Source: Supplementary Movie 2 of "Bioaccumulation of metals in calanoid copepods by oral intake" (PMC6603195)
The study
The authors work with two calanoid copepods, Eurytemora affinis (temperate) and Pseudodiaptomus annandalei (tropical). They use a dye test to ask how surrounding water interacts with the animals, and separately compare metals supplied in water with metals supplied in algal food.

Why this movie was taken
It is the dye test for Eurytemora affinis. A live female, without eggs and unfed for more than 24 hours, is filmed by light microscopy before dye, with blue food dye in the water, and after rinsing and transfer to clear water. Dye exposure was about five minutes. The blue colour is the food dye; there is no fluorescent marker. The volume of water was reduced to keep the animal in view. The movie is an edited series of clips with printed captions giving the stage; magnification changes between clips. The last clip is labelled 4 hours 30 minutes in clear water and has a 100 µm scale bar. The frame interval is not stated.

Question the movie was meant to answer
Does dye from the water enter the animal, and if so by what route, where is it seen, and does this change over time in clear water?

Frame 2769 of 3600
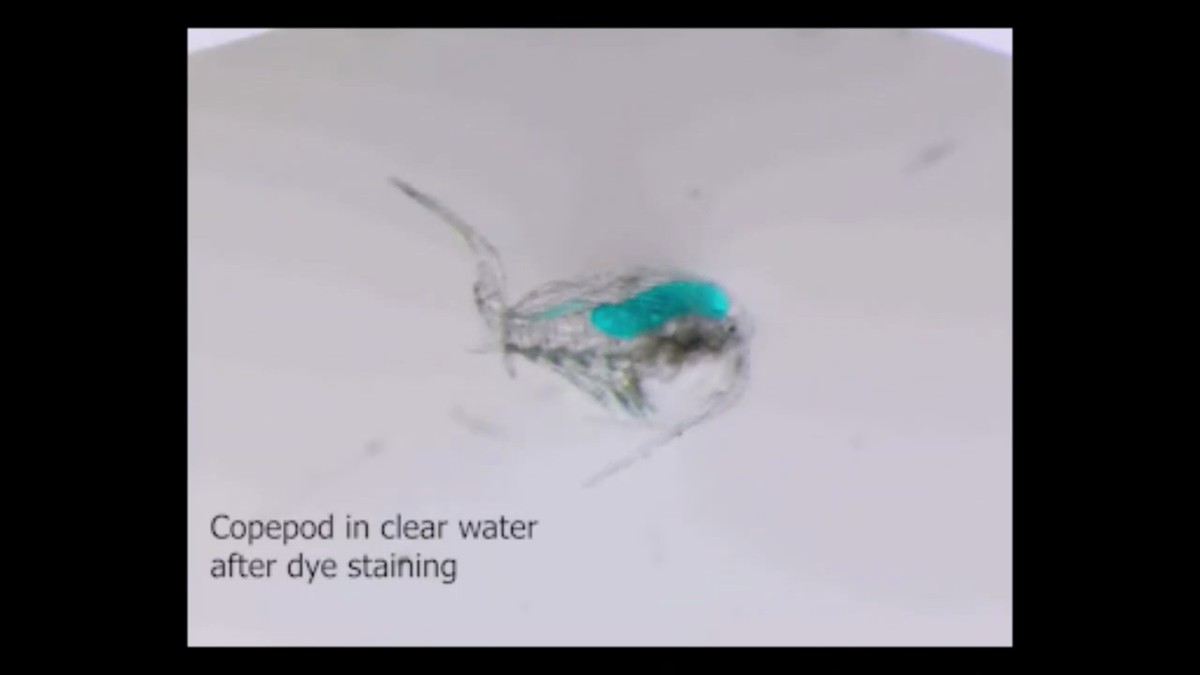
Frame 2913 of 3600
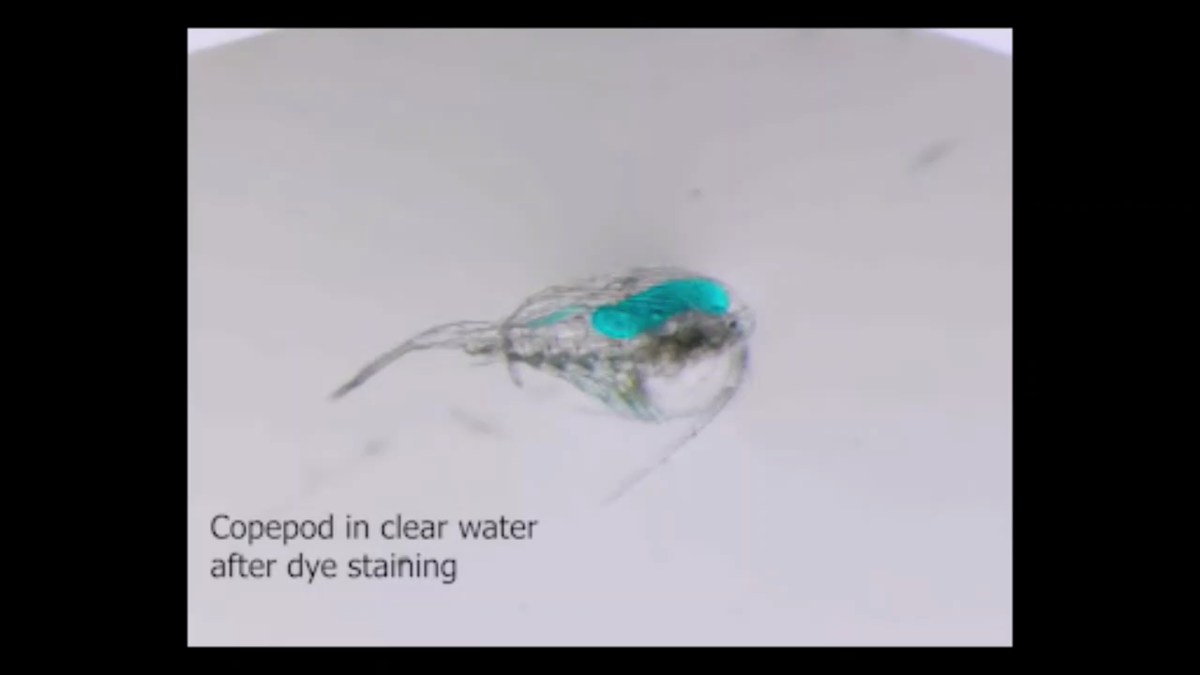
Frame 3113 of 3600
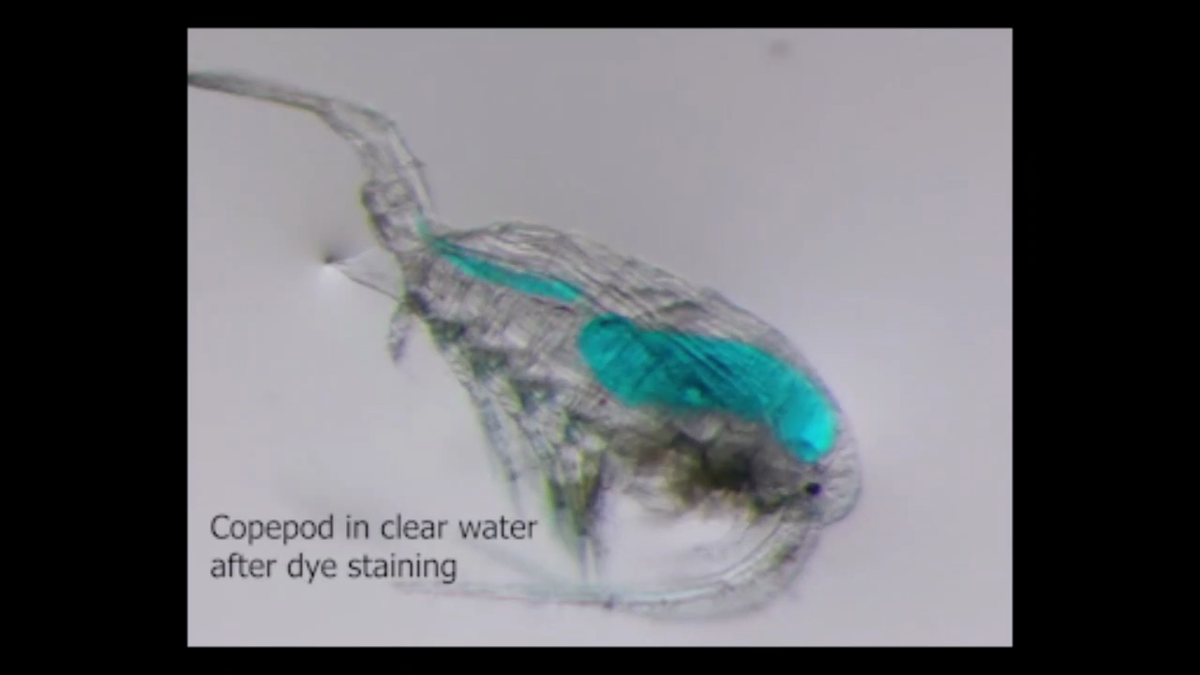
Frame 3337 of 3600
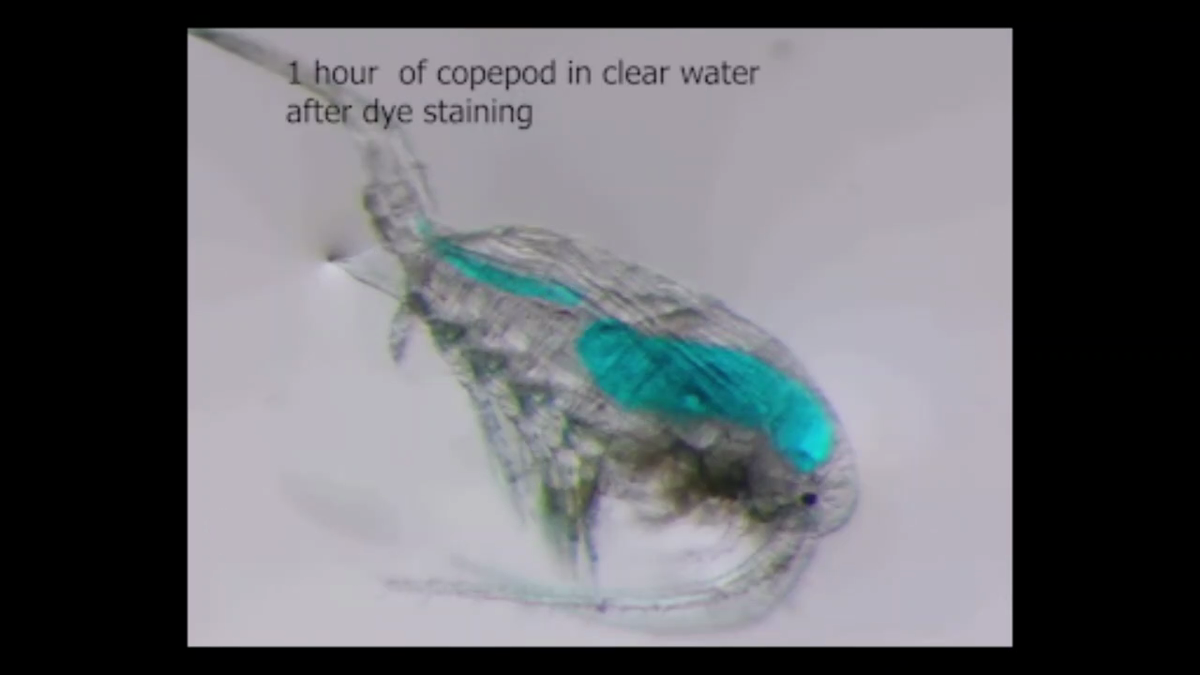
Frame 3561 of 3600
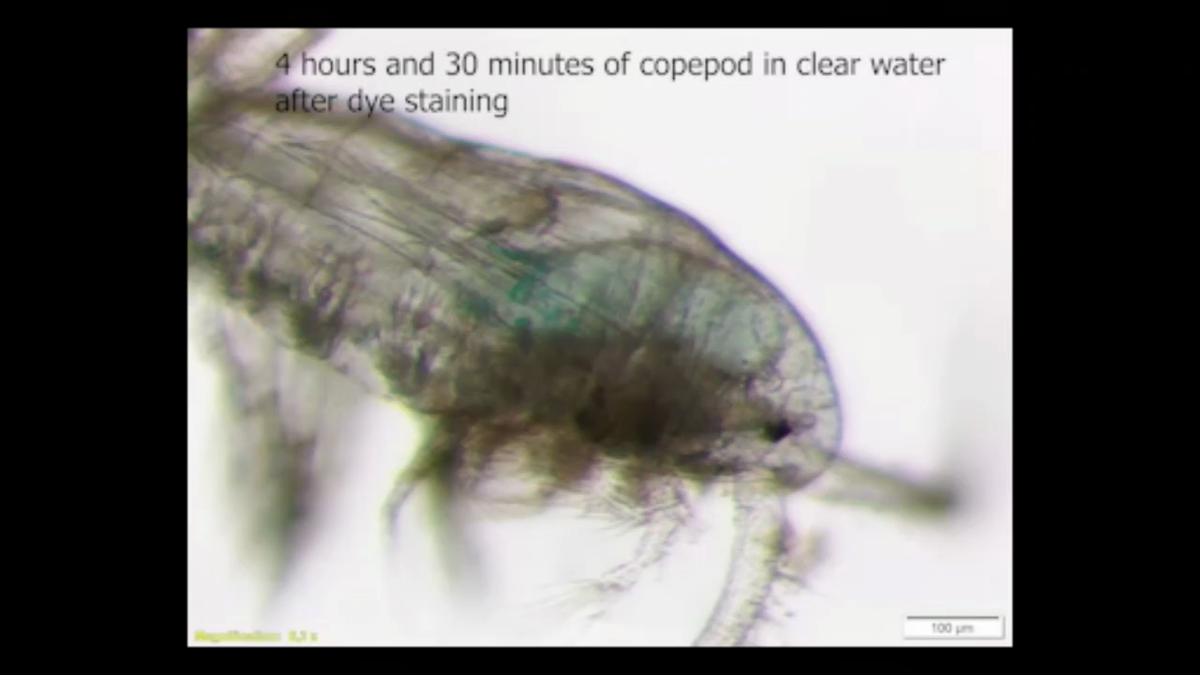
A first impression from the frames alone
Dye persists in a patchy zone of the midgut, possibly in a particular set of lining cells. Seen: the darkest remnant at 4 hours 30 minutes is a regional patch with spots about 10-20 µm across, not an even film. Known: copepod midguts have regional zones of absorptive and secretory cells. Inference: some lining cells may have bound or taken up dye, marking a place where waterborne solutes linger. Trapped luminal residue or mucus would look similar.

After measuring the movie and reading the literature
Swallowed dye lingers in one gut zone
In one small crustacean kept in clean water for four and a half hours after swallowing blue dye, the strongest colour left is a set of small spots in one short stretch of midgut; in a second species a similar band stays in place while dye moves past it, which fits the authors' view that the gut lining holds dye but does not show which cells, or that it is in cells at all.

Tests that would settle where the dye sits were not possible: the clip in question is two photographs, so the spots cannot be followed, and there are no sections or cell markers. The indirect test in the other species gave a mixed answer.

Copepods swallow water, and the question is whether anything dissolved in it stays in the gut wall. In one Eurytemora affinis after 4 hours 30 minutes in clear water, a pale midgut carries a darker, spotted patch at its rear. The patch is real. Its dye index reaches 0.21 where the gut ahead is near 0.01-0.02, and two of two pre-dye frames show none. Spot patterns match between the two stills, taken at different magnifications, at r=0.78 against at most 0.25 for shifted controls. Compact spots are about 10-19 by 7-15 µm. No separate zone is visible at one hour in the movie or in the two E. affinis of Fig. 4b, where dense dye could hide it.

In Pseudodiaptomus annandalei (one movie), a dark band keeps its place in two of two episodes while dye moves into the hind gut. Place is the firm part. Level is not: in the first episode up to about 30% of dye pixels at the band are clipped, and in the second, almost unclipped, the index falls from 0.71 to 0.37 and the blob shrinks. Some band dye therefore leaves, or is hidden by the mouthparts. What survives is an irregular blue ring in the one-hour still and clumps in two of two animals in Fig. 4a, with the rest of the gut clear.

I take retention at the wall of one midgut region as the best reading, at 0.65. Residue caught at a constriction is the main rival, at about 0.27; damage in a distended animal is also open. That both species show the same region is inferred from rough landmarks. 'A particular set of lining cells' is untested. A candidate exists, the vacuolated B cells of calanoid midgut zone II, known to me through a recent Acartia paper.

The source paper already makes the core claim. Its abstract says concentrated dye indicates adsorption into the gut epithelium, and Figs 2b and 4a show the patches. Figs 1 and 3 show uptake and excretion only. What is left is small: the late E. affinis spots, which its text does not describe, and a measured fixed band. I score it low.

A decisive test would be sections or confocal imaging with an impermeant fluorescent tracer, with cold or an endocytosis inhibitor as control.

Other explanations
1. Luminal residue, mucus or peritrophic material held at a fold or constriction: about 0.27. For: pale dye still lies in front of the E. affinis patch; the P. annandalei gut narrows just behind the band and the band shrinks as the hind gut fills. Against: a ring or clumps remain after the lumen clears, and Fig. 2b shows blobs at the sides of the gut. A static plug is not excluded.

2. Optical (thicker dye path, muscle stripes, overlying mouthparts): about 0.06. For: green darkness peaks beside the red peak. Against: in E. affinis the spots are green-blue, absent before dye, and match across two magnifications.

3. Compression or sharpening: about 0.01.

4. Damage, with dye entering dying cells after hours in little water: about 0.1, overlapping the main reading. For: the E. affinis gut is strongly distended by 1 h and stills cannot show it is alive. Against: the band occurs in actively moving P. annandalei.

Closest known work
PMC6603195 (opened, the source) is nearest: same phenomenon and epithelial reading, figured for P. annandalei. Left as new: only the measured fixed place of the band during flow (1 movie, 2 episodes) and the description of the spotted E. affinis remnant (1 animal). Neither changes the conclusion.

PMC13262048 (opened, passages): two-photon imaging of live Acartia; a B-cell area in midgut zone II, with vacuoles that expand on feeding, citing Hassett & Blades-Eckelbarger 1995 and Arnaud et al. 1978 (not opened). Same: a distinct midgut zone. Differs: black carbon, swelling and spectra; no dissolved dye held in B cells in the passages read.

PMC5957050 (opened, passages): Oithona gut chitin; peritrophic membrane more concentrated in the anterior midgut and several midgut shrinkages. Supports the trapped-residue rival; no dye retention in the passages read.

Fox on Daphnia is known only through the source.

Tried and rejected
Following the spots in time: impossible, two stills. Rear zone in earlier E. affinis frames: not seen, perhaps hidden by dense dye. Compression artefact: rejected. Constant dye level in the P. annandalei band as proof of wall binding: withdrawn, because episode 1 is clipped and episode 2 shows a fall. In the episode 2 kymograph 31 of 76 frames were dropped for poor eye tracking, and the animal tilts, so that episode was also checked by eye. Eye tracking failed briefly near frame 2297; the repeat kept 116 of 120 frames. P. annandalei pre-dye frames also gave zero, but one is out of focus and the boxes did not clearly cover the animal, so they are not used. Blob sizes in the P. annandalei still also caught caption and scale-bar pixels; only the midgut part was used. Ten searches found no paper on dissolved dye held in copepod B cells; they cover titles and abstracts only, so that absence is weak.

